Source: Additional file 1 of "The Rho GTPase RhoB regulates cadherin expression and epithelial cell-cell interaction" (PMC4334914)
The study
The authors use siRNA to deplete RhoB, a small GTPase found on the plasma membrane and endosomes, in cultured human prostate cancer cell lines, and test what it does in cell-cell adhesion, cadherins and cell migration. DU145 cells are epithelial in morphology and form colonies with E-cadherin-based junctions.

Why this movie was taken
It is the timelapse that goes with the DU145 migration analysis. Two panels side by side: left, cells transfected with non-targeting siRNA (label siControl; siControl-1); right, cells transfected with RhoB siRNA (label siRhoB; siRhoB-2). Phase contrast, no fluorescent marker. For the migration measurements, cells were on tissue culture-treated plastic and were tracked from 58–60 h after transfection for 12–14 h; the exact span of this clip and its frame interval are not given, and no clock is printed. 52 frames. Scale bars 50 µm.

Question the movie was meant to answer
How do DU145 cells move and contact one another over time with control siRNA and with RhoB siRNA, and do the two cultures differ?

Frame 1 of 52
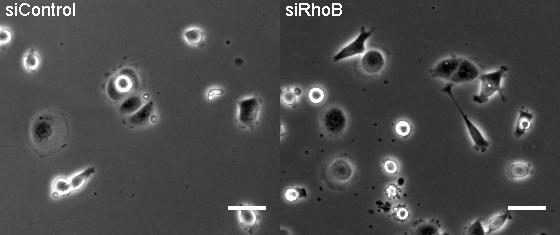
These are DU145 prostate cancer cells, sparsely plated on plastic, where each cell balances gripping the substrate against gripping its neighbours. In epithelial cells generally, E-cadherin links neighbours and couples through catenins to actin, while Rac-driven lamellipodia and Rho-driven contraction move the cell over integrin adhesions. RhoB sits at the plasma membrane and on endosomes, and in other cells it influences receptor and integrin trafficking, so its loss could alter junctions, motility or both. The movie asks which by following cells depleted for more than two days, if it matches the stated tracking window.

At the start, both cultures mix adhesion states. Control cells include a small cluster, with flattened cells pressed together beneath a phase-bright rounded one, and a broadly spread solitary cell with a wide, thin lamella around its nucleus. RhoB-depleted cells include similarly round, unpolarised spread cells and a closely apposed pair, but also angular cells and one spindle with a long, thin process reaching the pair's vicinity. Bright, round cells in both may be poorly attached, mitotic or dying; the knobbly ones amid debris are probably dying. The knockdown field is more crowded, which itself raises encounters, and one frame cannot show migration or whether contacts last.

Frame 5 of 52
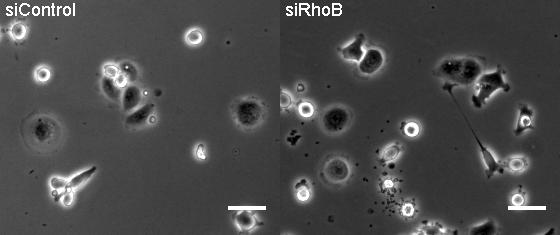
Mitosis explains at least one of the bright, rounded control cells: the one on top of the cluster stays spherical, elongates by frame 4 and is two small bright daughters by frame 5, with the flattened neighbours still pressed together beneath. The rounded cell beside the elongated control cell also becomes two lobes, probably another division, though a hidden cell could have emerged. The angular solitary control cell becomes discoid, probably by extending lamella all round, so it spreads without travelling far.

In the RhoB-depleted culture, the spindle cell's body moves away from the pair while its tail tip stays put, drawing the process longer and thinner. Its front now meets another cell. Persistent rear adhesion or weak tail contraction could explain this, but one cell cannot implicate RhoB. The angular cell beside a round neighbour shortens its pointed end yet keeps contact, and the pair also holds together. RhoB depletion therefore has not abolished contacts here, and round, nearly stationary cells persist in both cultures.

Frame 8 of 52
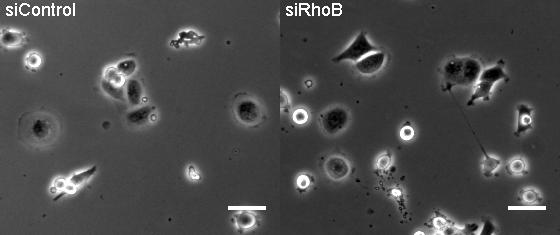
Control cells are still leaving mitosis. The isolated round cell becomes hourglass-shaped at frame 6, consistent with cytokinesis, then flattens into a lobed, ruffled body by frame 8, though two separate daughters cannot be made out. On the cluster, one daughter already dims and begins to flatten by frames 7–8 while its sister stays bright and round, so the new cells are starting to rebuild adhesion in place. A gap opens between two flattened cells beneath them, so control contacts can loosen too. The two lobes by the elongated cell become rounder rather than flattening, making my division reading less certain.

RhoB-depleted cells change shape more than position. The angular cell re-extends a long point away from its round neighbour, which now flattens along a longer shared border, so the contact survives the protrusion. The spindle cell has stalled: its tail stays anchored and thins, its body shortens, and its front draws back from the cell it had met. A nearby oval cell rounds up, then partly respreads without visibly dividing, perhaps through transient loss of adhesion. These few cells do not establish a difference in migration.

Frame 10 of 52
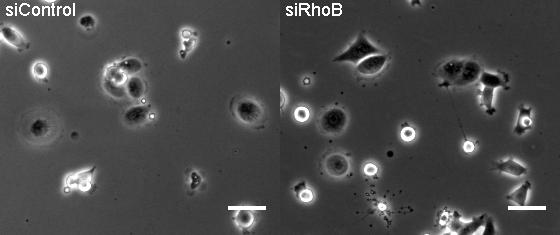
The trailing RhoB-depleted spindle cell loses its front grip before its tail: its body narrows, then becomes a small bright sphere and moves back along the thin process, whose far end still holds beside the pair. Tension in the tail probably helps pull the body back once front adhesions fail, which weakens my suggestion that the tail could not contract. Mitotic rounding or early death could look the same at this point. Meanwhile, two rounded cells nearby flatten into angular, polarised shapes, so depleted cells can still build adhesions and protrude. The pair beside the tail stays joined, while the two angular cells next to it hinge apart but keep a narrow contact.

In the control, the lobed cell that had spread after its hourglass stage retracts into a bright, elongated clump, so my cytokinesis reading is now doubtful. The elongated control cell shortens its point and brightens against its still-rounded partners, so it is contracting. The cluster keeps its contacts as its new daughters flatten further among the older cells, and the discoid cells hardly travel. Shape cycling occurs in both cultures, with no clear difference yet.

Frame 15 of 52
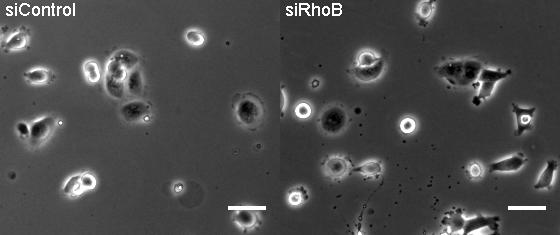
The broad control cell breaks its symmetry: its disc-shaped lamella first draws in along one edge, then by frame 15 the cell is compact and angular. A small, dark, fast-moving cell arrives beside it only after that retraction starts, so contact may reinforce the change but probably did not trigger it. Local Rho-driven contraction is a likely cause. The elongated control cell probably withdraws its point completely and is a smooth sphere by frame 12, while a formerly rounded partner flattens and lengthens by frame 15, so the two seem to exchange shapes in contact. The lobed cell's two halves become one smooth oval, so cytokinesis failed or never began. A bright two-lobed pair, perhaps joined daughters, enters and reaches the cluster without spreading; proximity does not yet prove a junction. One shrunken control cell becomes a bright remnant beside a faint balloon, suggesting lysis.

Among RhoB-depleted cells, the tethered sphere respreads, its tail releases and shortens, and it becomes a spindle before rounding again. Not having divided or died, it favours adhesion cycling over those earlier alternatives. The angular cell retracts its point and rounds up, possibly for mitosis, while staying against its neighbour. Another rounded cell flattens and reaches a discoid cell, whereas two elongated cells touch and separate. RhoB-depleted cells can therefore detach tails and form or keep contacts.

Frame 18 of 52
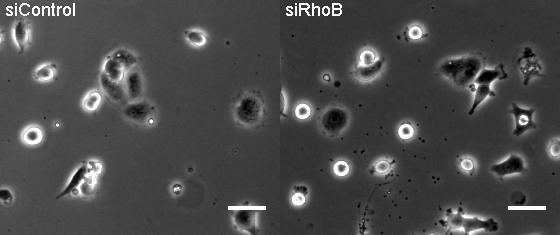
Adhesion loss now outpaces adhesion building in individual cells of both cultures. The compact control cell pulls in all its lamella and rounds within one frame, becoming a smooth, bright sphere by frame 17, so its earlier edge retraction was probably the start of rounding, perhaps for mitosis, rather than simple symmetry breaking. Its small dark visitor moves off, so that contact was brief. Another control cell rounds and partly respreads, while the two-lobed pair turns and slides along the cluster's flank without flattening, evidence against a firm junction. The newly elongated control cell extends a long point away from its smooth, round partner, which abruptly becomes knobbly by frame 18. Such blebbing accompanies apoptosis, but also migration and cytokinesis [PMC6933522], so one frame cannot tell which.

In the RhoB-depleted culture, the touching discoid and spindle-like cells separate as both contract; the discoid one becomes spherical. Yet the hinged angular pair keeps its contact while one member extends a new point, and the rounded cell stays against its crescent-shaped neighbour without dividing. Contact loss and persistence still occur in both cultures.

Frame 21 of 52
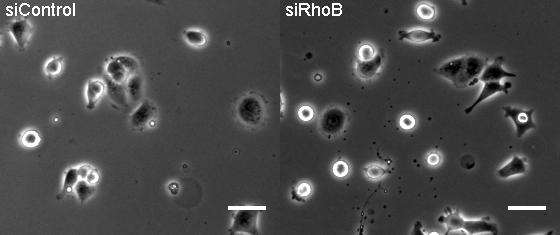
Respreading now dominates in several cells that had rounded. In the control, the bright pair beside the cluster flattens into a teardrop with a pointed rear, so it can build adhesions; whether it is one cell or two sisters still joined remains open. My case against a firm junction, resting on its failure to spread, weakens. A second flat, angular cell emerges beside the elongated control cell. Their knobbly partner loses its blebs and resolves into two smooth, rounded lobes, which fits cytokinesis after mitotic rounding, or recovery from transient blebbing, better than apoptosis.

Among RhoB-depleted cells, an undivided sphere extends two opposite ruffled ends and becomes a spindle, while another rounds for two frames and then respreads: adhesion cycling, not mitosis. A third stays round yet travels nearly a scale bar, in roughly the same direction as a drifting cell remnant, so weak attachment and medium flow are likelier than crawling. The hinged angular cells stay joined while one draws out a long process, so their contact bears continued shape change. Neither culture yet looks distinctly more motile.

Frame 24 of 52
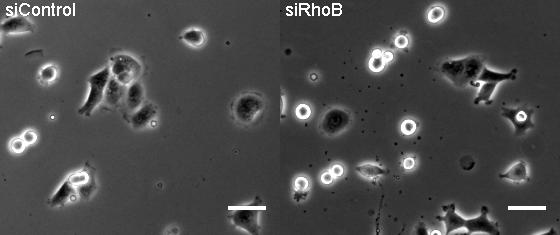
Mitosis now runs in both cultures. A smooth control sphere splits into two bright daughters by frame 22, and so does a RhoB-depleted one. The rounded RhoB-depleted cell beside the crescent-shaped one also divides: it widens, shows two lobes by frame 23 and is two small spheres by frame 24, so its long rounding was mitotic after all. Its neighbour rounds as this happens but stays touching the daughters, perhaps losing substrate grip or entering mitosis itself. RhoB is therefore not required here for rounding or cytokinesis, though some may remain after knockdown.

The control teardrop spreads into an angular body lying along the cluster's flank. The contact outlasts spreading and lengthens, so it is possibly a new junction; the shared outline does not show whether one cell or two joined sisters arrived.

Other RhoB-depleted cells still cycle adhesion. One sphere becomes a spindle with a ruffled end, then rounds again nearer that end: displacement through grip and contraction, rather than drift alone. Another spindle also rounds. One hinged angular cell retracts its long process, contracts and respreads without losing its partner. A motility difference remains unproven.

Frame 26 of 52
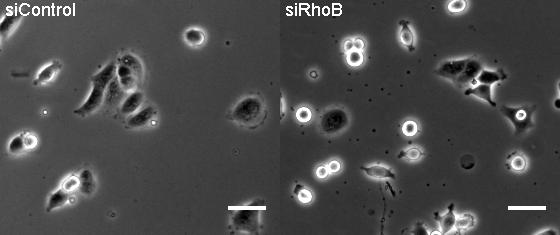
Daughter cells are now rebuilding substrate adhesion, unevenly. In the control pair that divided by frame 22, one daughter flattens by frame 26 while its sister stays bright and round against it, whereas the RhoB-depleted daughters of similar age both remain spherical. One pair per culture cannot show that RhoB speeds respreading.

The other RhoB-depleted daughters and their rounded neighbour shift together by more than half a scale bar within one frame, still touching. They have no visible lamellae, so weak substrate grip and flow are likelier than crawling; cell-cell adhesion, or an unfinished midbody between the sisters, could hold them together.

Adhesion cycling continues. Two RhoB-depleted spheres extend opposite ends into spindles, an existing spindle contracts and re-extends within two frames, and a triangular cell rounds through an oval stage. A control sphere also becomes a spindle, so this is not unique to knockdown. Most control cluster cells hold their contacts, as do the hinged RhoB-depleted pair.

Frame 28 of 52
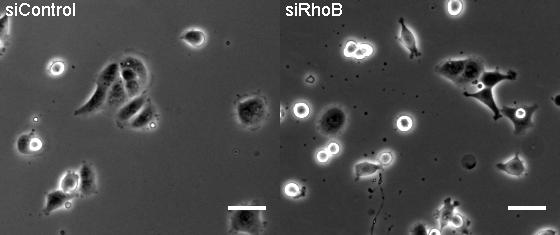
RhoB-depleted cells are forming contacts by cycling their grip on the plastic. Two neighbours alternate: one spindle rounds while the other extends, then by frame 28 the first respreads as an angular cell and the second contracts into a sphere that ends up against it, having moved over half a scale bar. Gripping, then contracting toward one end, could produce this step; whether the touch becomes a junction is not yet clear. A ruffled, rounded cell also spreads into a triangle.

The hinged angular cells stay joined while stretching their processes, and one tip now meets the angular cell beyond, extending the chain. The daughters and their neighbour rearrange into a compact clump without separating, so their association survives a change of shape.

In the control, a spindle becomes a sphere, a rounded cell draws out a point, and the broad solitary cell retracts its lamella, so adhesion cycling remains shared. The body on the cluster's flank narrows at a waist between two dark masses, so the two-lobed arrival was probably a joined pair of sisters now spreading as two cells within the colony. Both the control round daughter and the RhoB-depleted pair remain unspread, giving no clear difference in respreading.

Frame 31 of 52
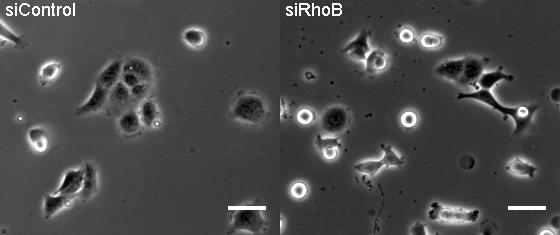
RhoB-depleted cells now respread while keeping company. The clump containing one set of daughters opens out: one cell extends two opposite processes by frame 30 and becomes angular by frame 31. A rounded member, probably the daughters' former neighbour, elongates into two lobes at frames 29–30, consistent with its own division, then puts out a lamella while still touching the first cell. Contact outlasting renewed substrate grip points to real cell-cell adhesion rather than loose cells merely trapped together. The alternating neighbours also lengthen into two spindles joined at a narrow contact, so their touch is probably more than a collision. The hinged chain holds, its newest contact intact.

In the other RhoB-depleted daughter pair, one cell flattens against the discoid cell while its sister stays round, repeating the control pair's asymmetry.

Control cells also recover: a sphere becomes a spindle, and the bright cell between the elongated cells flattens snugly against both, so its blebbing was not death. The daughters born on the cluster now lie flat inside it as two small cells, so division has enlarged the colony. Two cells on the cluster's flank round up slightly and part along much of their shared border, so control junctions are remodelling too. Elongation remains more conspicuous after knockdown, but faster migration is not established.

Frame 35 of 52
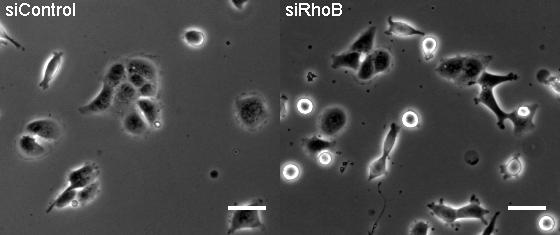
Spreading and close association now go together in both cultures. In the control, the daughter that had lagged since frame 22 flattens by frame 34, and the sisters now lie side by side as broad cells, so its delay was temporary. Another control cell stretches from an oval into a spindle, while the cluster and the group of three reshape without dispersing.

The RhoB-depleted clump flattens into four distinguishable bodies, still together. Two of them lie side by side along a straight border from frame 32, where the two-lobed cell had been, so the rounded neighbour very probably divided too. The narrow-contact pair is more telling: one cell redirects its front, both withdraw side points, and they swing end to end while staying joined, so the contact bears traction as polarity changes. A long, ruffle-ended cell narrows midway into two angular bodies, either late cytokinesis or two overlapping cells pulling apart. In the hinged chain, one member retracts its long process without breaking contact.

RhoB depletion thus spares contact persistence in these cells, but their contacts are often narrower than control ones; whether that reflects weaker junctions is untested.

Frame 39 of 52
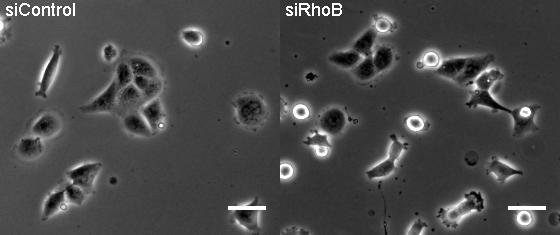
Contraction brings one RhoB-depleted cell to a new neighbour. The spindle above the clump becomes a sphere by frame 38 near its end away from the narrow process, then touches the clump. Another sphere, with a small protrusion, comes to rest against the flat pair; neither touch is yet a proven junction. In the hinged chain, one member retracts its long arm and rounds in one frame yet stays wedged between its neighbours, while the next cell keeps hold through a thinning process. These contacts therefore survive loss of spreading. The ruffle-ended body's waist fills out, yet two central masses remain distinguishable, so two closely pressed cells, or one with two nuclei after failed cytokinesis, fit better than a single ordinary cell.

Control cells mostly reshape in place: the spindle lengthens, and the cluster and trio stay together. The sisters keep only a narrower contact. A small dark cell or fragment reaches the cluster's vicinity, but a distant speck moves the same way, suggesting flow rather than crawling.

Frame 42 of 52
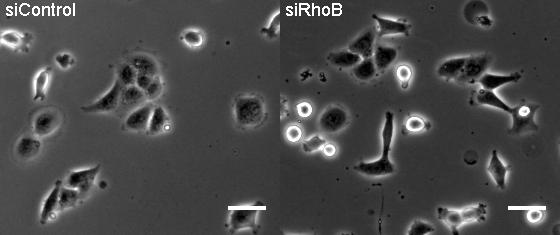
RhoB-depleted cells re-grip the plastic quickly after contraction, and not every contact outlasts this. The sphere touching the clump respreads within one frame into an angular spindle whose end still reaches the clump, so that touch may be becoming a junction. The sphere resting on the flat pair instead moves away without spreading, which fits a passing collision. The rounded chain member draws out a new arm while staying joined at its base to the next cell, whose link to the last cell broadens.

The narrow-contact pair is now almost T-shaped: one cell resolves two tips into one and lengthens, pulling outward yet keeping hold. The ruffle-ended body pinches again between its two masses without parting, most simply two adjoining cells, although a stalled late cytokinesis is not excluded.

Control cells also contract fast: the long spindle holds for three frames, then shortens and brightens in one. The two flank cells press side by side while loosening from the cluster, whose core stays intact.

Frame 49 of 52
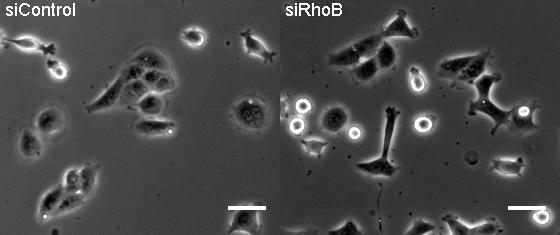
Contacts in both cultures are being widened or lost as cells redistribute their grip. In the control, the flank pair splits its allegiance: one cell swings parallel to the cluster's edge and opens a gap, while the other flattens against the cluster, so my reading of both loosening now holds for only one. A small dark cell pauses at the cluster's pointed end, then turns and reaches the trio; the stop and change of course fit steady flow poorly, but crawling is not proven. A control spindle rounds, respreads and rounds again.

The RhoB-depleted sisters beside the discoid cell part: the angular one rounds, then respreads, and by frame 46 its still-round sister has come away and moves off, about 25 frames after they divided. The control sisters, of similar age, remain neighbours, but one pair per culture cannot show weaker adhesion. RhoB-depleted chain members shorten their arms and broaden the contact between them, consistent with junction expansion. The T-shaped pair survives a brief thinning at its joint. The clump's newest neighbour becomes triangular but still touches it, while one clump member narrows its contacts. A solitary spindle reorients with little travel. Contact persistence in groups, not clearly faster travel, remains the firmer finding after knockdown.

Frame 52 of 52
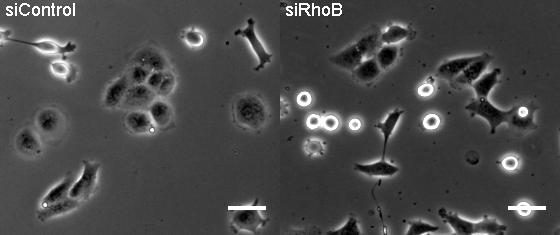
Contraction again tests the contacts in both cultures, and most hold. In the T-shaped RhoB-depleted pair, the upright cell's body shortens away from the joint and puts out a new side protrusion, leaving only a thin tether by frame 52; the link persists but looks close to failing. The clump's newest neighbour rounds in frame 50 and respreads by frame 52, still touching. The flat discoid cell contracts as a bright sphere meets it and becomes spherical itself; coincident mitosis or contact-triggered contraction would both fit. The hinged chain holds.

In the control, the cluster's pointed cell retracts its tail against its neighbours, and the flank cells press side by side again, so the gap I read as loosening was temporary. The colony now packs about eight cells, against five at the start, having gained two daughters' worth of division and the joined pair without losing a member. The small dark cell apparently crosses the trio, emerging at its far end in frame 51, which favours crawling.

Overall, adhesion cycling and lasting contacts occur in both cultures. RhoB-depleted cells more often look elongated and narrowly joined, but only tracking many cells could establish a speed difference.

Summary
These DU145 cells balance grip on the plastic, cortical contraction and adhesion to neighbours. The frame interval is unknown, so times are frame numbers. At frame 1 both cultures mix spread discs, angular cells and bright rounded cells. Many cells then cycle: they retract, round, and respread as discs or spindles, some without dividing. Anchored tails and contraction toward one end turn some cycles into displacement, probably through Rho-driven myosin activity, which phase contrast cannot show.

Both cultures divide (control at 5 and 22; RhoB-depleted at 22, 23–24 and probably 29–30). The control cluster grows from about five cells to eight: one division whose daughters flatten in place (7–28), plus a joined pair that arrives by 15, spreads along the flank from 21 and resolves into two cells from about 27. It is compact at 52; the trio persists. The control sisters of frame 22 both flatten by 34–35 and remain neighbours, whereas one RhoB-depleted sister stays round and the two part at about 46. RhoB-depleted cells build a clump (24–35), extend a hinged chain (from 28), and form a narrowly joined pair (28–31) that is down to a thin tether by 52. Several broad control cells barely travel, as do many rounded RhoB-depleted cells.

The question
The movie answers partly. Both cultures make, remodel and sometimes lose contacts, so RhoB depletion does not abolish cell-cell adhesion in these cells; knockdown level is not visible. Control contacts tend to be broad and packed (frames 35, 52). RhoB-depleted contacts include similarly broad ones in the clump and flat pair, but also narrow links that stretch (hinged chain, 26–52; tethered pair, 31–52). Elongated cells seem commoner after knockdown, though controls also make spindles (52). In earlier work RhoB-depleted PC3 cells moved faster and less persistently, with single DU145 cells said to behave similarly [PMC3376739]. I cannot say from this movie that depleted cells migrate faster: many only change shape, flow moves loose cells, densities differ, and there is one field per condition. Tracking and replicate siRNAs are needed.

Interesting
1. Some RhoB-depleted cells round and respread without dividing, as in frames 10–15 and 26–28; controls also do this. Frequent rounding and lower surface β1 integrin are reported in RhoB-depleted PC3 cells [PMC3376739], so unstable substrate grip is plausible here. I am confident of the cycling, not of its cause. Test it by imaging paxillin and myosin, counting cycles per cell, and rescuing with siRNA-resistant RhoB.

2. Dividing or rounded cells can stay beside neighbours in both cultures: the control daughters settle inside their cluster, and the RhoB-depleted daughters shift with their neighbour around frame 26, then spread together by 35. Junctions may outlast loss of substrate grip, although midbodies or chance proximity could contribute, and one RhoB-depleted sister pair does separate. Confidence is moderate. Test with E-cadherin-GFP and calcium chelation or blocking antibody.

3. A bright round body, about 14 µm across, sits on or in the angular cell at the chain's end throughout frames 1–52, following it and losing its darker centre by about frame 50. It could be a vacuole, an adherent dead cell or a cell-in-cell structure; entosis in other cells uses cadherins and Rho/ROCK contractility [PMC12524069]. Its persistence is clear, its identity is not. Test with membrane, nuclear and lysosomal dyes in confocal sections.

